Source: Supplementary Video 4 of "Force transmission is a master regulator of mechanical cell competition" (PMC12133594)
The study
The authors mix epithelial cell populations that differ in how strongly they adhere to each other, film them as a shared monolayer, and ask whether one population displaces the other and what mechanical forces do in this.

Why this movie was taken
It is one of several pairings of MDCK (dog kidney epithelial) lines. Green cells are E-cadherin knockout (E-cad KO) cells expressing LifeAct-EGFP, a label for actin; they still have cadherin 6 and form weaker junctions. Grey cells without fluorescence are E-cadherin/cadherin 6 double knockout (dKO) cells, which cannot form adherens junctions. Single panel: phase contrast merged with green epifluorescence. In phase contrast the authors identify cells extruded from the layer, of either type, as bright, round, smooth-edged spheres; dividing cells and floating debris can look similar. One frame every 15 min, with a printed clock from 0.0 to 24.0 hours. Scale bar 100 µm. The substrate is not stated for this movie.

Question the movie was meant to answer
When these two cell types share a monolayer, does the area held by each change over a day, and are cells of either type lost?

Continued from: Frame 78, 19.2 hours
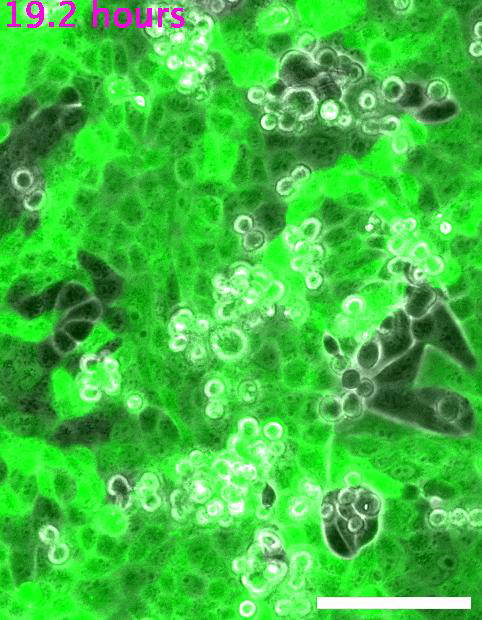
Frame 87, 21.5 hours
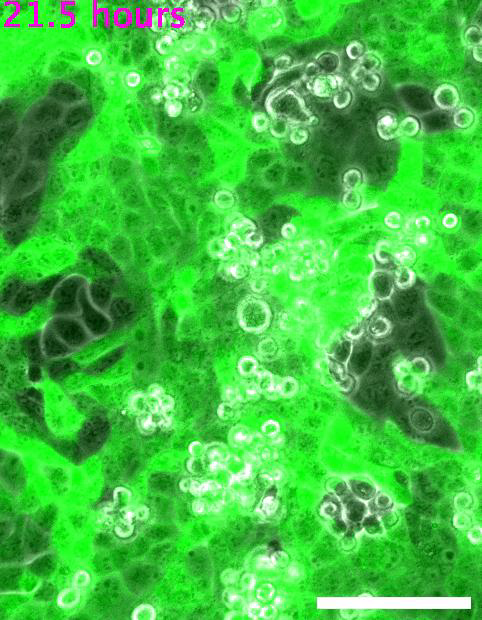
DKO cells make a late recovery in two islands, even as E-cad KO cells crush a smaller, enclosed group. In the left-centre chain, the domed, bright-bordered cells broaden into polygons among flat dKO neighbours, and the island grows by about half. The left-edge island grows by more than a third, its lower end extending along the E-cad KO border. Space released by yielding neighbours probably lets both relax from compression, although cells may also enter at the field's edge.

The broad, faint-bordered patch spreading below the round bodies of the upper-right island is probably not dKO. It keeps a weak LifeAct signal, clearly above that of the unlabelled pair beside it, and resembles the weakly labelled sheet that surrounded this island earlier. Its advance against LifeAct-bright cells is therefore probably an exchange of space within the E-cad KO population. dKO cells remain there mainly as rounded bodies, a thin strip and the pair.

In the right-hand island, dKO cells close most of the E-cad KO notch between the lobes by 20.8 hours, and labelled spheres sit there, candidate E-cad KO losses. Its left side stays crowded with small rounded bodies.

The tail group fails from below: its lower spindles narrow by 20.5, and by 21.5 only small, mostly rounded cells remain, consistent with some extrusion.

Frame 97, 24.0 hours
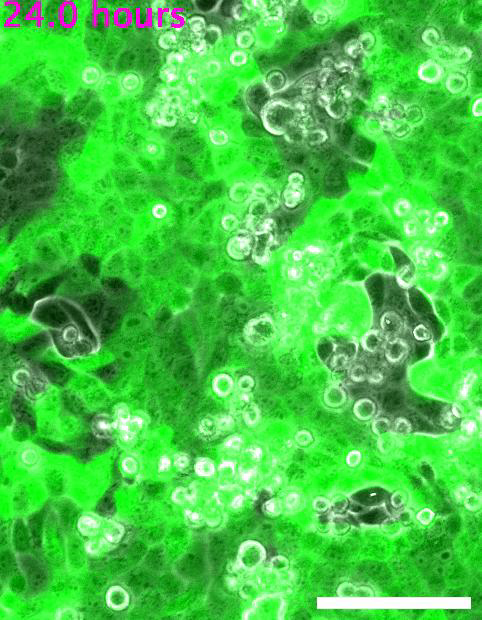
The late dKO recovery partly unravels. The left-edge island retreats, losing about a quarter of its area, and the left-centre island's domed core shrinks to a few stretched cells carrying rounded bodies, although flat dKO cells around it still hold most of the ground gained. In the upper-right region, the weakly labelled E-cad KO sheet narrows from 22.2 hours as brighter E-cad KO cells advance, so ground also changes hands within that line. The dKO pair beside it is pinched by 23.5, then replaced by granular material among E-cad KO cells, consistent with extrusion and perhaps death.

In the right-hand island, a broad E-cad KO lobe bites in from the right as its tapered lower lobe blunts, and the island loses about 15%. Its cells compact again and spheres gather over them. In the tail group, a lens of dKO cells persists among the rounded bodies.

Over the day, dKO cells fall from about a fifth of the field to roughly a tenth and make up most identifiable losses, but replacement remains incomplete. Weak cadherin 6 junctions probably let E-cad KO cells share load that dKO cells bear singly; forces were not measured here.

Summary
Epithelial cells hold their area through substrate adhesion, cortical contraction and junctions that pass force to neighbours. E-cad KO cells retain weaker, cadherin 6-based junctions; dKO cells have no adherens junctions. At 0.0 hours, dKO islands sat within an E-cad KO majority. Until about 3.8 hours ground moved both ways: an E-cad KO bridge recoiled and dKO cells filled its track. By 4.8–5.8 hours E-cad KO cells were squeezing and fragmenting dKO islands, yet dKO cells re-spread around 7.0 hours and by 10.0 had regained nearly their starting area. E-cad KO cells then dismantled the tail from 12.2 hours, broke up the compact lower island between 14.2 and 16.8 hours and compressed the right-hand dKO stronghold from 17.8 hours. A smaller dKO recovery in the left-centre and left-edge islands by 21.5 hours was partly lost by 24.0. Slow compaction often preceded quick rounding or granulation, consistent with extrusion. Both lines probably alternate between contraction and spreading, with dKO cells less able to keep their gains.

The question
The movie answers largely for area and partly for loss. dKO cells hold about 19–21% of the field at 0.0 hours, 12–13% at 6.0, 19–21% again at 10.0, 12–15% at 15.0 and 8–10% at 24.0, so E-cad KO cells gain net area, but in waves. Weakly labelled E-cad KO cells beside the upper-right island blur its border, but leaving that region out still gives a loss of roughly 40–45%. Migration across the field's edges and division also contribute. In the study's companion movie, the same labelled line loses about a third of its area to wild-type cells, so carrying LifeAct does not by itself make cells win. Cells are probably lost from both lines. dKO cells account for most losses I could trace (2.0–2.5, 4.8, 12.2–16.8, 23.5–24.0 hours); labelled spheres at 3.8, 16.8 and 20.8–21.5 hours are E-cad KO candidates. The bright rims of rounded bodies cover about five times more of the field at 24.0 than at 0.0, but many bodies lie over labelled cells, leaving their origin uncertain. The movie cannot show that junction strength or force caused this.

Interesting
1. dKO cells switch between flat, faint-bordered and domed, bright-bordered packing, and some rounded cells re-spread (9.0–10.0 hours). Compaction may be a reversible response to confinement, or desmosomes or other adhesions may hold them together. The switching is fairly certain, the cause unknown. Test: stain desmosomes and tight junctions, and track dKO cells carrying a nuclear label with 3D imaging.

2. Some population borders become smooth and curved: around the compact lower island at 10.0 hours and where an E-cad KO lobe bulges into dKO cells at 24.0. This could reflect interfacial tension or a pressure difference; moderately sure of the shape, unsure of the mechanism. Test: laser-cut the border, image myosin, and inhibit contractility.

3. Slow squeezing often ends in collapse within one to three frames (14.2–15.0, 18.2–18.8 hours), while broader islands often last. Loss may require an attachment threshold, favoured by small island size, or a sensitivity to crowding: in other MDCK cells, those silenced for scribble, crowding alone is enough for elimination, through raised p53 (PMC4848481). This is tentative, since exceptions occurred. Test: pattern islands of defined size while recording traction, focal adhesions, p53 and caspase activity.

